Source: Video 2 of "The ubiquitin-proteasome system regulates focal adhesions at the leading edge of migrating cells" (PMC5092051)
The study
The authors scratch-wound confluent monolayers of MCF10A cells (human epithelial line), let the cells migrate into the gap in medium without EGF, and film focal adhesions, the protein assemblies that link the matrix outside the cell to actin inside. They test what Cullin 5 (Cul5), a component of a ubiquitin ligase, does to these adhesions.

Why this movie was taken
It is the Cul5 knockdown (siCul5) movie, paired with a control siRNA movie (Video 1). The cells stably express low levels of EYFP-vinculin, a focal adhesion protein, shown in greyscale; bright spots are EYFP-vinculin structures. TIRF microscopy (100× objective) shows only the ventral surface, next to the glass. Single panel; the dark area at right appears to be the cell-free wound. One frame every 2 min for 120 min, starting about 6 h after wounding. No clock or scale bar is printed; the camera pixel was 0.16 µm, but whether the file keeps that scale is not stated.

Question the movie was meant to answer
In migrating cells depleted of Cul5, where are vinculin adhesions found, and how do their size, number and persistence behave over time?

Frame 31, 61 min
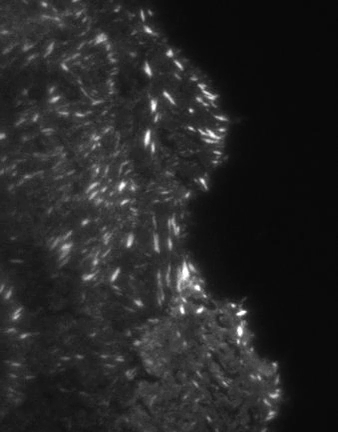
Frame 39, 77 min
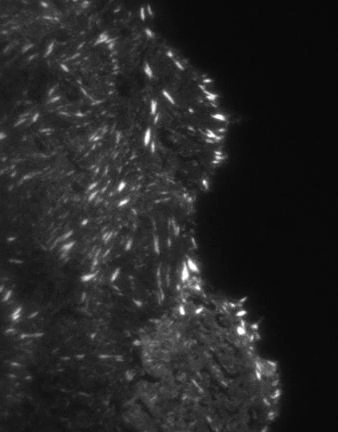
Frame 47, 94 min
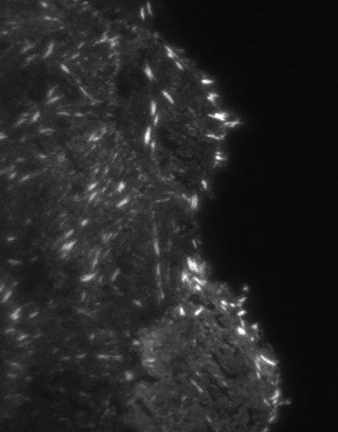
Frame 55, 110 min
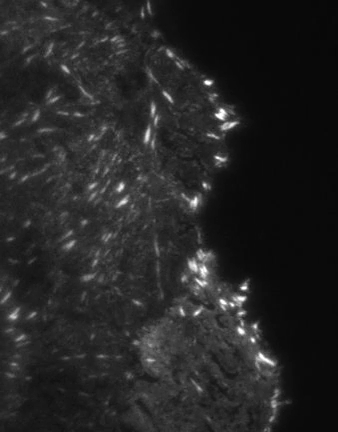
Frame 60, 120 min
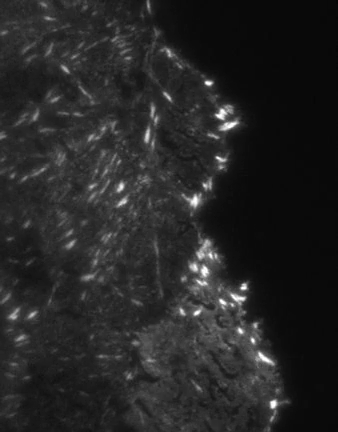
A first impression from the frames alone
The longest-lived adhesions line up along one wound-parallel track crossing much of the field. Seen: by about 94-120 min the upper lobe's persistent central group, the faint streak above it and the surviving thin line in the concave stretch lie on nearly one curve roughly parallel to the wound, with adhesion long axes along that curve. Adhesions off the track mostly turn over. Inference: long life may depend on belonging to a shared structure such as a transverse arc, a supracellular cable or a cell-cell border under the leaders' rear, rather than on distance from the front. The notes describe these adhesions separately, not as one alignment.

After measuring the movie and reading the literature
Long-lived adhesion line is not one track
In this one movie several bright, lasting adhesions line up behind the advancing edge, but about nine in ten of the equally long-lived adhesions lie elsewhere, and the apparent line joins separate pieces that arose at different times and places.

Two tests the claim needs cannot be run: actin or junction imaging, and further siCul5 fields. Of those I could run, significant lifetime gain, continuity and line-specific behaviour came out against it. This report concerns one siCul5 movie.

The first reader saw long-lived vinculin adhesions falling on one wound-parallel track and suggested that a shared structure gives long life. The alignment is partly real. Bright, steep plaques lie near a line from the upper margin through the upper lobe to the concave stretch, and the 8 elongated objects there are tilted 12° from vertical, against 46° for 122 others. Drift and saturation do not explain it.

They are not the longest-lived adhesions as a class: 8 of 82 tracks of at least 100 min lie on the line, and the same strip moved 50 px inward holds more persistent objects, 12 against 7. Among adhesions present at the start, 6 of 19 on the line and 18% of 207 off it lasted that long (p=0.22). Some results lean the reader's way: early 40-min survival is higher on the line, the strip count just passes the random 95th percentile, and among the brightest adhesions 5 of 8 last, against 12 of 35. These counts are small and the strip was chosen after the fact.

Nor is it visibly one structure. Between y 155 and 205 there is no lasting plaque and no more ridge signal than on parallel lines. The upper streak grows late from a dissolving plaque and turns to an off-line adhesion. Top-margin plaques are born late at the edge; the other groups started elsewhere.

What aligns each group is untested. I first read approaching plaques as ends of contracting bundles, but a systematic count weakens this: 3 of 6 on-line pairs converge, all through one concave plaque and partly duplicates, and so do 18 of 31 off-line pairs; control pairs show 8 converging and 9 diverging. Short bundles, a leftover edge or a cell border remain possible.

The control movie has no similar line by eye, but one field cannot test Cul5. The paper shows this field in Fig. 1a and, flipped, colour-coded for persistence in Fig. 1c; the passages read mention no alignment. The nearest opened paper, PMC4714978, already describes edge-parallel stress fibres with aligned adhesions at both ends.

Verdict: observation partly confirmed; interpretation not supported; ordinary biology, low interest.

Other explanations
1. One shared arc or supracellular cable confers long life (about 5%). Needs actin imaging (not available). For: collinear, co-oriented, slight excess of long tracks, brightest class 5 of 8 versus 12 of 35. Against: no excess ridge in the gap, streak diverts, different birth times, no significant lifetime gain. An actin cable free of vinculin could cross the gap unseen.
2. Cell-cell border under the leaders' rear (about 15%). Needs a junction or membrane marker (not available). For: late thin curved streaks at the dark/bright boundary of the lobe; concave segment ends at the bright lower cell. Against: central plaques look like discrete focal adhesions; no continuous line across the gap.
3. Brightness or distance from the front, not line membership, sets lifetime (contributing, about 35%, not exclusive). For: off the strip too, frame-1 median life rises with brightness, 22, 42, 58 min. Against: within the brightest class the strip still tends longer; the paper finds no significant lengthening of life with size, and a positive size/disassembly-rate correlation in siCul5 cells (R 0.38 front, 0.41 back).
4. Drift, repeats or saturation (<3%).

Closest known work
Nearest opened, PMC4714978 (passages): ventral stress fibres form from fused arcs, usually perpendicular to migration, with a large aligned adhesion at each end. Same: edge-parallel elongated adhesions. Differs: U2OS cells with actin imaged; bundles only inferred here.
PMC5092051 (source, passages and figures): same adhesions in Fig. 1a,c; no alignment claim found.
PMC10482382 (passages): actin cables at concave and vinculin adhesions at convex MDCK edges. Differs: no adhesion lifetimes.
PMC4309897 (passages): cites discontinuous supracellular cables anchored through focal adhesions. Differs: non-adherent gaps.
PMC6639384 (passages): protein exchange depends on whether adhesions lie parallel to the edge. Differs: not adhesion lifetime.
PMC8610420 (passages): several adhesions along one stress fibre in migrating epithelium. Differs: fibres along migration, Drosophila.
PMC4072770: opened, little in the passages returned; abstract only.
Left as new: only the description of this one field's alignment, which does not amount to a finding.

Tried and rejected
Tracking at three thresholds: on-strip share lasting >=100 min is 13, 16, 20% against 7, 8, 7% off, a descriptive excess that shrinks to non-significance among frame-1 adhesions. Best-strip search over the front zone finds the line (12 of 36) but within chance (median 11, 95th percentile 14); whole-field best is elsewhere, 16 of 82. Paired sliding as evidence of bundles: rejected as line-specific. Edge-parallel versus other adhesions by distance: parallel slightly more persistent at 40-80 px (0.89 vs 0.79; siCon 0.83 vs 0.73), equal or reversed at most other distances except 0-15 px in siCon (0.79 vs 0.56, n=10 and 2). Limits: hand-drawn strip; nearest-peak tracking can chain neighbours; pixel scale unsettled, so distances are in pixels.

